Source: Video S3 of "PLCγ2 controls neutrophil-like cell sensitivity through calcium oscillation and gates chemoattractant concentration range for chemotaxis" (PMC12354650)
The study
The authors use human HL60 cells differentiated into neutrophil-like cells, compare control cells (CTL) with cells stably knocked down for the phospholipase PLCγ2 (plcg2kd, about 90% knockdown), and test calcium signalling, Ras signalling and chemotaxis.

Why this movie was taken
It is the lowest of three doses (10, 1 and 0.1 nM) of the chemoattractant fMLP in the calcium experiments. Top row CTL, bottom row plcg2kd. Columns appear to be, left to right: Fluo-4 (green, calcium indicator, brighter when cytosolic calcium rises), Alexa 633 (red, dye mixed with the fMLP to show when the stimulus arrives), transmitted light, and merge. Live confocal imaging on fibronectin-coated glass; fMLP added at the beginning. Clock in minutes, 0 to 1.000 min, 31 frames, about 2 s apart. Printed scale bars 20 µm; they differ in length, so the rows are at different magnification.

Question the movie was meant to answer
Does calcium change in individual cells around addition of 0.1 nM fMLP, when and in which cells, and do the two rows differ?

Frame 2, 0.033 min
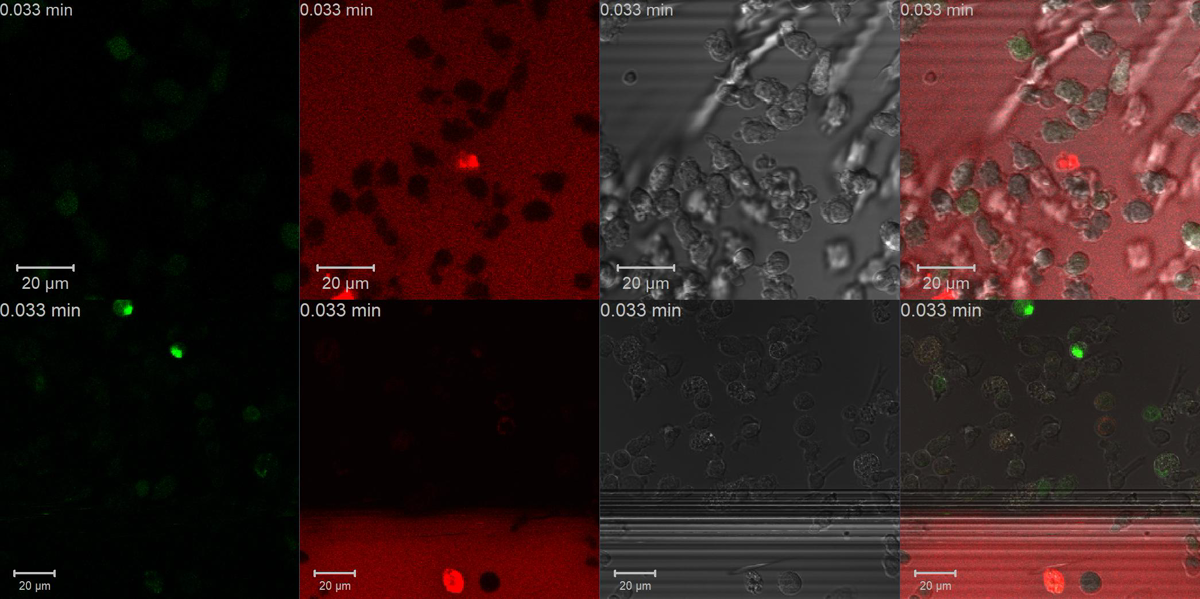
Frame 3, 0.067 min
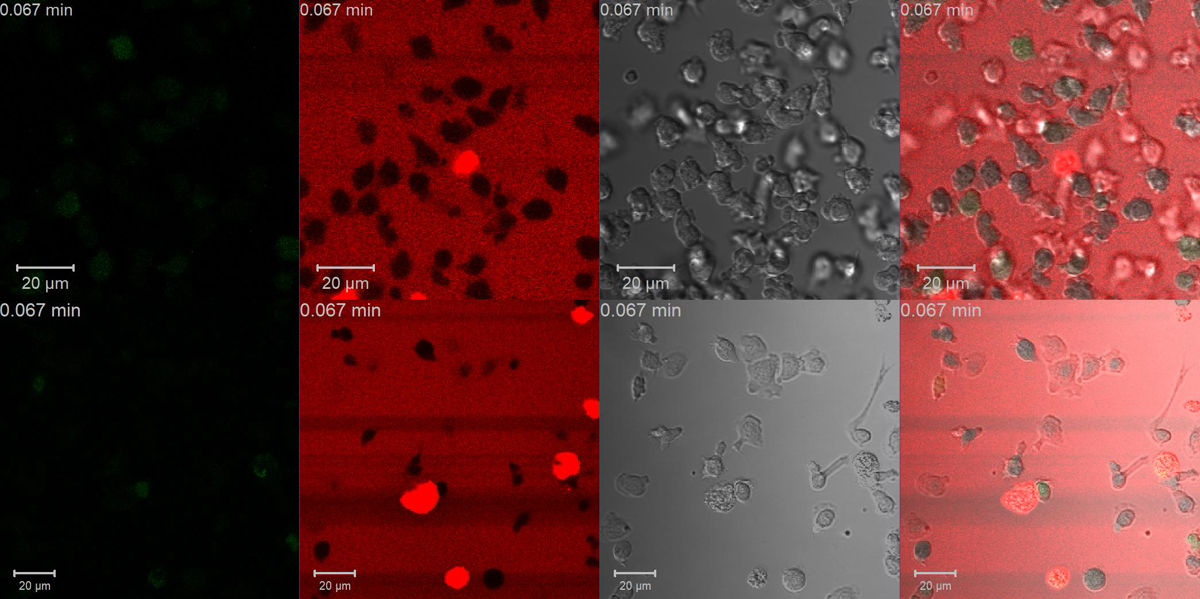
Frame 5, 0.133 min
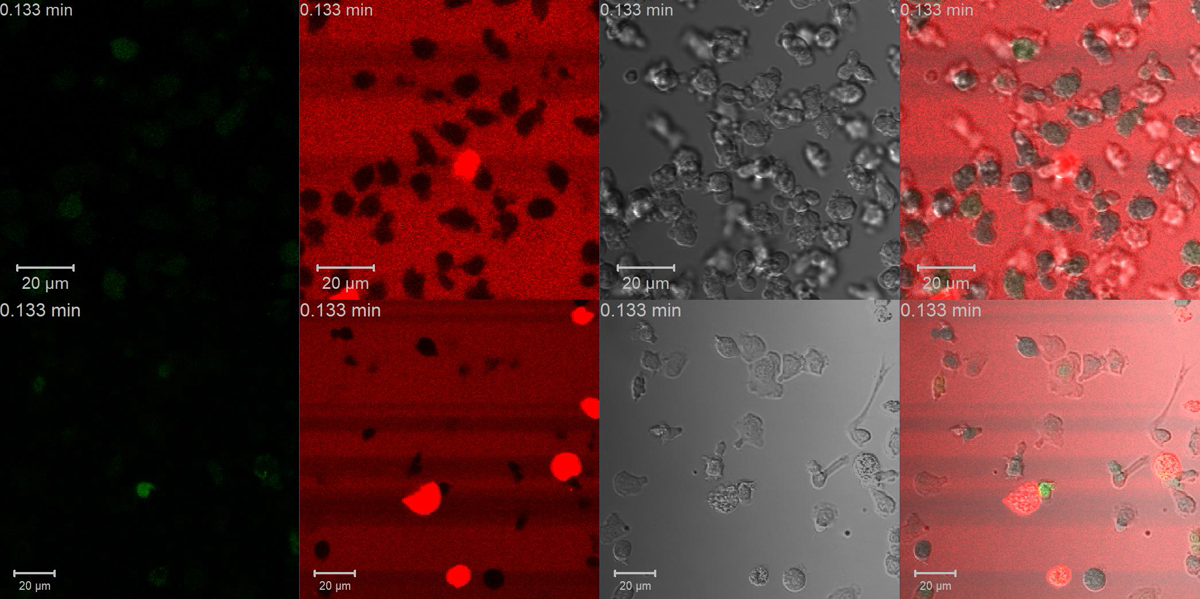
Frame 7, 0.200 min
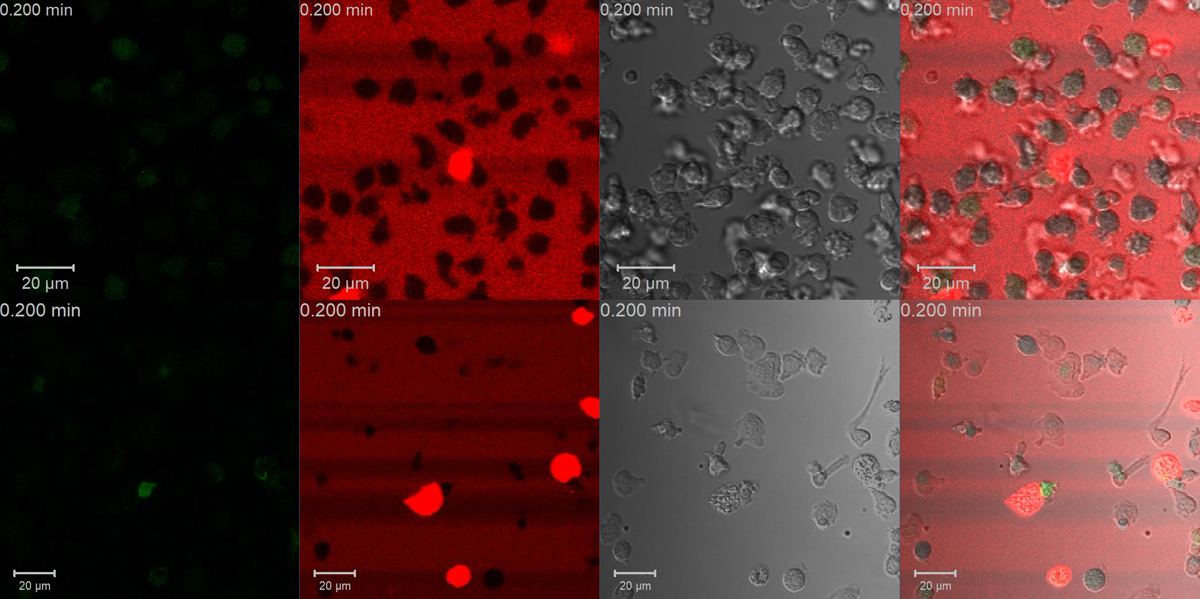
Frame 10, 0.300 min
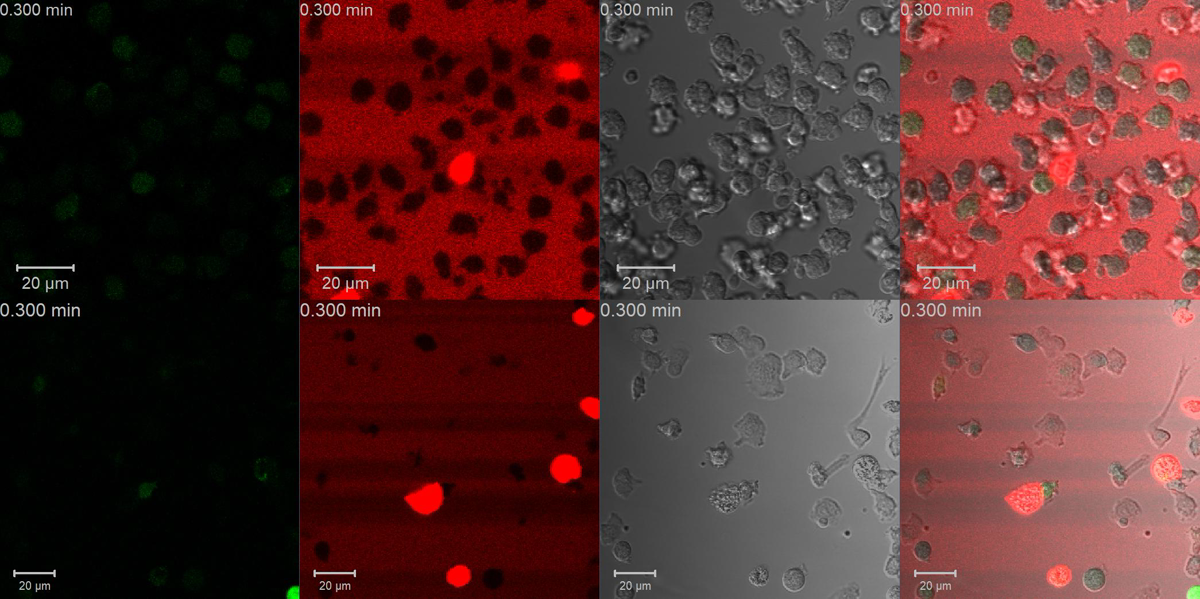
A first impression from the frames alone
A minority of PLCγ2-depleted cells give a shared, brief calcium transient 2-4 s after a near-threshold stimulus, while followed controls give none. Seen: four attached knockdown cells gain Fluo-4 from about 0.100 min and lose it together, and are back near their starting level by about 0.367 min. The process cell keeps its dye-excluding silhouette, so focus does not explain its change. Known: formyl peptide receptors can drive IP3 through Gβγ-PLCβ, so PLCγ2 is not strictly required. Inference: losing PLCγ2 might leave more PIP2 for PLCβ, remove a brake, or select for sensitive cells, any of which could lower the threshold for all-or-none release. Flow, ATP from leaky cells and chance are strong rivals.

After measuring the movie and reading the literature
Few knockdown cells flash calcium after stimulus
In one field of PLCγ2-depleted neutrophil-like cells, 4 of 26 attached cells gave a brief calcium rise within about 4 s of a very weak stimulus being squirted on, but no test here shows whether the chemical, the flow or nearby damaged cells caused it, or that control cells differ.

What could not be tested comes first: there is no vehicle bolus, receptor block, rescue or second 0.1 nM calcium field, and the comparison with controls does not hold firmly.

Neutrophil-like cells answer formyl peptide with a fast release of stored calcium. The source says 0.1 nM fMLP triggers no synchronised response in either cell type. The first reader saw four PLCγ2-depleted cells brighten together.

They do. In this one field, 4 of 26 intact attached cells rise between frames 3 and 4, two to four seconds after dye arrives, peak 2.6-3.9 times above their starting level, and are low again at frame 14 after a focus slip recovers. Blank areas rise by at most 2.1 grey levels; these cells rise by 8 to 53. Dye-excluding silhouettes hold steady in three. The cluster cell was not tracked and its exclusion falls during its decay, so it is less secure. Five weaker risers make the count depend on the cut-off, and one right-edge cell rises a frame earlier.

The timing points to delivery: 4 of 6 or 7 onsets fall in one interval, though this was tested after seeing it. Which part of delivery acts is unknown. The jet removes many cells and others fill with dye; force alone can trigger calcium in a minority of HL-60 cells on P-selectin. Nearness to dye-filled cells is only a weak trend (p = 0.12).

Of 32 followed controls none shows a lasting rise, but only 27 are followed from frame 3. Then 4/26 against 0/27 gives p = 0.051, and 0.19 if one flickering control counts; automated tracks alone give 0.034 and 0.11. So a lower threshold after PLCγ2 loss is not shown.

The paper partly contains the observation: Figure S1B plots two of 13 depleted cells with such a rise, uncommented. Its shared dip at 22 s coincides with the movie's focus slip, suggesting the same recording. I also asked whether the plotted control rises are cells settling into view. Matching regions filled with cells as they brightened, but reversed or shifted traces matched equally well, and one trace also fitted in-focus regions. That remains only a possibility. Video 2 reuses Video 1's knockdown recording, so it gives no independent repeat.

Verdict: a real, small, delivery-timed transient in one field, partly plotted in the supplement; cause and link to PLCγ2 untested. A vehicle-plus-dye bolus with and without FPR1 block, over many fields and scoring only cells already in focus, would decide it.

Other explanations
1. Delivery flow (about 0.2). For: bolus removes many KD cells; shear evokes Ca2+ in adhered HL-60 cells, 10-31% of them (PMC5260098) and in neutrophils (PMC9497066). Against: those used P-selectin or LFA-1 ligation under sustained shear, with lowest activation on bare/BSA substrate. Not excluded.
2. Contents of leaky, dye-filled cells (about 0.15). For: two of four responders are about 9-11 µm from one, a third 25 µm. Against: one is about 64 µm away, close neighbours stay weak, permutation p = 0.12 with the looser 9-cell set. Not excluded.
3. Coincident spontaneous spikes (about 0.1). Against: clustering p 2e-5 to 8e-4, but post hoc. For: two KD cells spike later (f14, f24).
4. Focus/bleed-through (about 0.1). Against: steady exclusion in three, saturated red cells show no matching green jump. For: drift is present and the cluster cell's exclusion falls during decay.
5. Control silence is partly limited sensitivity: comparing grey levels with Fig. S1, KD about 3.1-3.2 and CTL about 10.6-12.9 author units per grey level. This would make the KD row about 3.4 times brighter on screen, but it depends on by-eye reading and on ROI matches that a check shows are not unique, so it is only a possibility.

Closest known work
Nearest: PMC12354650 (source, opened): same recording; Fig. S1B plots 2 of 13 KD cells with such a rise. Left as new: only the remark that 4 of 26 attached KD cells rise within one frame interval, against the text's 'no synchronized response'.
PMC5260098 (opened): Fluo-4 in HL-60 on P-selectin under shear, 10-31% of cells burst. Same cell line, dye and minority response; different trigger, undifferentiated cells.
PMC9497066 (opened): shear-driven Ca2+ through LFA-1 in neutrophils; different substrate and stimulus.
PMC9630474 (opened, keyword passages only): same group, CAPRI knockdown at 0.1 nM; Ras/Rap1 and actin; no calcium passage returned.
PMC11201259, PMC7372224, PMC11372221 (abstracts only): ATP/fMLP calcium, swarm alarm signals, Gβγ-PLCβ calcium.
No paper found on PLCγ2 loss lowering the fMLP calcium threshold (8 searches).

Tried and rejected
- Trace-to-region matching for S1A controls: failed its null, claim withdrawn to a possibility.
- 33 as control denominator: replaced by 27 tracked from f3; p rose from 0.033 to 0.051.
- Defocus as cause of the rise: unlikely in three cells, less secure in the cluster cell.
- Random spikes: unlikely, but the window was chosen after seeing it.
- Proximity to dye-filled cells: p = 0.12.
- Video 2 KD as a repeat: rejected, same recording as Video 1 KD; whole-row correlations in a check were inflated by layout.
- Global green means: rejected, displaced cells re-enter the plane.

